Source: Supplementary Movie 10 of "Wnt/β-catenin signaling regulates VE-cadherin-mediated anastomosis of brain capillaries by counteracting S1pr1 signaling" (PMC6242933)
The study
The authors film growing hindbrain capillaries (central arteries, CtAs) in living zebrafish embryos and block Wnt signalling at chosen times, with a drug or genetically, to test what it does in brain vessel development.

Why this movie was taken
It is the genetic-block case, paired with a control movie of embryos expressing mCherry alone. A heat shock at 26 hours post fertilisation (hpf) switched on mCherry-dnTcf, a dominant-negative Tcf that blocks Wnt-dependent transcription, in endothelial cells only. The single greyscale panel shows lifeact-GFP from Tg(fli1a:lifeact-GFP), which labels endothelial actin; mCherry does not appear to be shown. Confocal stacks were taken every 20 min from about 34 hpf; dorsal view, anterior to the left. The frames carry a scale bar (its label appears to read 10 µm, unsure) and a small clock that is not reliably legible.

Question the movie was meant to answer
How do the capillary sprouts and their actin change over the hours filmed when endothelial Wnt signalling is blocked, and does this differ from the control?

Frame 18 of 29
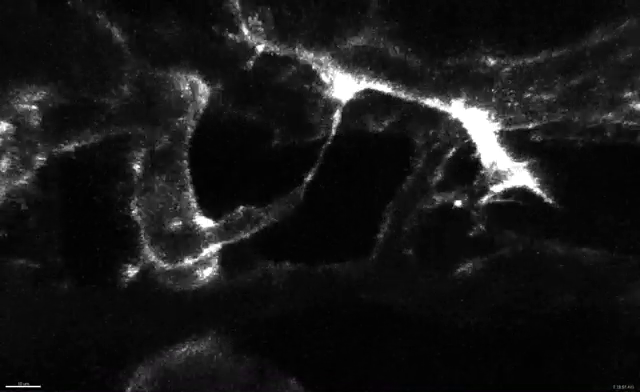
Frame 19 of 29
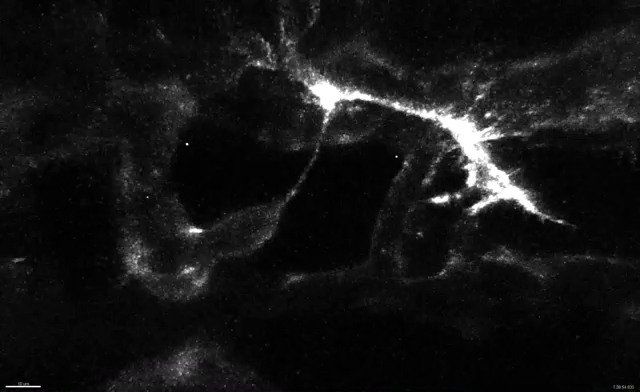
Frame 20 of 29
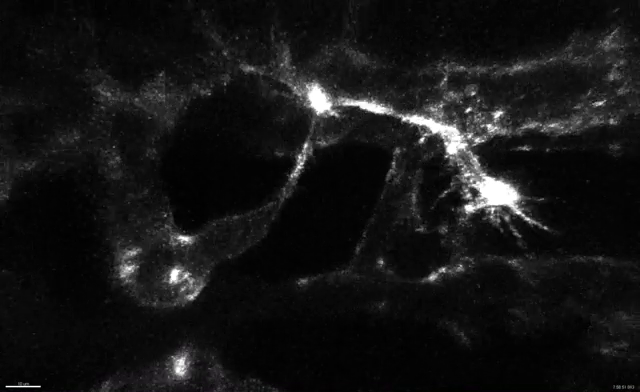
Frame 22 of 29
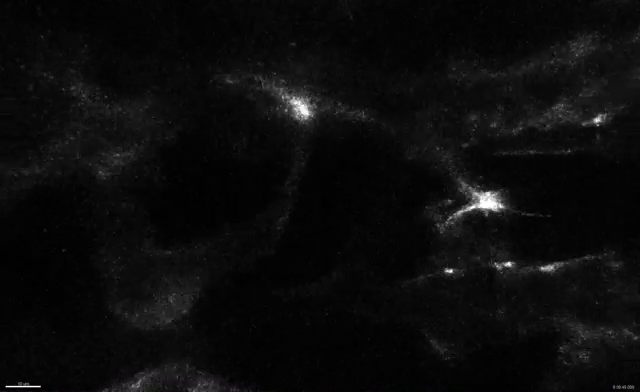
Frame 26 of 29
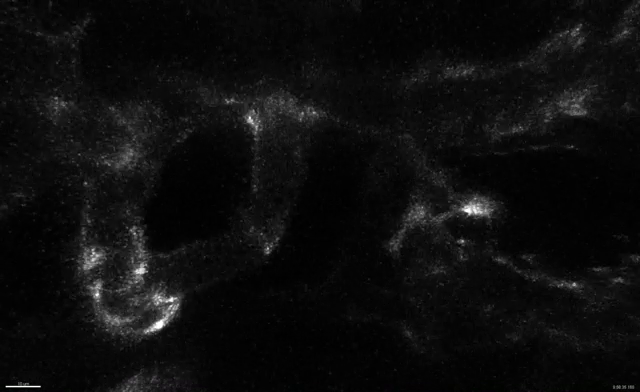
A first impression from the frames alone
An actin knot at the sprout's root may act as a gate that holds back final lumen opening. Seen: the sleeve with two F-actin margins is already well along the link by frame 21, while the posterior stalk stays narrow under a compact actin knot through frame 23. In frame 24 the knot flattens into a broad plate and an open wedge appears directly below it. By frame 26 the knot has mostly dispersed and the stalk is wide. Inference: the slow step under Tcf block may sit at the channel-side root, as an actin plug, a cell still plugging the entrance or a constricted neck, rather than only at the sprout-to-sprout contact. That would change where the delay is placed. The knot could equally be a passive cell body that moves away once the lumen opens.

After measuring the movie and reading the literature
Actin-rich sprout base stays until the vessel opens
In one growing fish brain capillary with Wnt signalling blocked, the second sprout stays thin under a bright actin knot until it opens, but a bright base is also present before opening in both control embryos checked closely, so the knot is most likely an ordinary unopened sprout base, and whether it holds the opening back is untested.

When two brain capillary sprouts join, a hollow must pass from one through the link into the other. In this Wnt-blocked embryo the first reader saw a sleeve in the link while the second sprout's stalk stayed thin beneath a bright actin knot, and asked whether the knot is a gate. The deciding tests (minute-scale timing, luminal and nuclear labels, ablation) cannot be run here, so cause is untested.

What is seen, in 1 of 1 sprout pair: the stalk averages 3-5 um through frame 21, 8 um at frame 23, 11 um at frame 24 and about 18 um from frame 26. The knot widens into a plate at frame 24, then fades. The whole frame dims at frame 22 and the knot is clipped before that, so its earlier shrinkage is not trusted.

The order does not show a gate. At frame 24 the stalk under the knot is 15 um wide while the knot is still at full brightness, and the narrowest point is mid-stalk, at the tip of an actin-edged V. The lower stalk was already wide at frame 23. But directly below the knot, shape change and opening share one 20-min interval, so neither is shown to come first.

Controls suggest a normal stage. In 2 of 2 closely viewed control embryos a bright root is present until the interval in which the stalk opens. Some measurements go the other way: the control knot is less distinct from its stalk (peak/stalk about 2, against 3-19 here), blends with it at frames 12-14, and is compact for only about 1:40. Equal persistence in controls is not established. In a third control the link is last to open.

What is left: roughly two hours pass between the sleeve reaching the stalk's foot and the stalk opening, longer than the control's whole contact-to-opening time of 1:40 in Fig. 2f. This compares one pair with one pair. The authors' measure, contact to completed lumen, merges these stages.

Fig. 2f pictures this sprout at the knot and plate stages, and Fig. 2d draws the second stalk opening last; the text read does not discuss the knot. Nearest known elsewhere: nucleus-containing regions can impede an advancing lumen in zebrafish trunk vessels (PMC4610218).

Judgement: observation confirmed; whether the knot gates opening cannot be told; most likely an ordinary unlumenised sprout base that changes as the lumen arrives.

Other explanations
1. General obstruction by a cell body or nucleus at the root, in all sprouts, cleared more slowly under Tcf block: about 20%. For: lumens are known to have trouble passing the nuclear region (PMC4610218); disc at the root after opening in Movie 9; more distinct knot and longer wait in the main movie. Against: narrowest point at f24 is mid-stalk; no nuclear label; one Wnt-blocked opening only.
2. Causal actin gate specific to Tcf block: about 8%. For: knot and thin stalk coexist for hours and change together (1 of 1); the unopened posterior IWR-1 sprout keeps its knot to the last frame. Against: bright roots before opening in 2 of 2 controls; knot at full brightness when the stalk opens; no perturbation.
3. Last barrier where two lumens meet in mid-stalk: about 9%. For: one sleeve climbs the stalk and a V descends from the root, tip from y~218 (f24) to ~250 (f25). Against: the V could be a sliding junction. In Movie 11 the second stalk opens first and the link stays constricted, so the last place to open varies.
4. Display, focus or bleaching artefact for the whole change: about 3%. The dimming is real, but widening occurs over f23-26 at similar brightness.

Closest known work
Nearest outside the source: PMC4610218 (opened): in zebrafish trunk vessels the lumen often does not penetrate the region holding the prophase nucleus, and nuclei may impede membrane invagination. Same: a compact cell region can hold a lumen back. Differs: trunk, dividing cells, no Wnt block, not the sprout root.
PMC6242933 (source, opened): same sprout in Fig. 2f and same order in Fig. 2d; does not name the knot or split the delay by segment.
PMC8380458 (opened): luminal pockets at contacts later join the nascent lumen; sprout-base junctions detach in rasip1 mutants. Differs: no actin knot.
PMC6119192 (opened): F-actin protrusions at junction poles. Differs: not a root knot.
PMC11841990 (opened): cites inverse blebbing and pressure; no root knot in passages read.
PMC11550478, PMC4456509: abstract openings only.
Left as new: only that, in this one Wnt-blocked sprout, part of the delay falls after the sleeve reaches the second stalk.

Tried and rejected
A first tracer following the stalk from the knot was confounded by channel haze and branches; replaced by rows crossing the dark pockets, overlays checked. Movie 9 widths were first computed with the main movie's scale; its bar was not measured, so they are given in pixels. Several Movie 9 widths at f21-23 are failures (one wall traced inside an open tube) and are not used. The IWR-1 middle sprout was tried as a case of knot loss without opening, but its root dims f36-38 (219 to 49) along with noisy widening (13 to 29 px) and a display drop, so it cannot serve. Movie 6 peak position wandered along the stalk, so it does not isolate the knot. An earlier version of this report counted 3 of 3 controls, a 4 h control knot and both refuters as met; these were too strong and are withdrawn. Link width frame by frame was not measured in the control, so the segment-by-segment delay comparison is by eye.

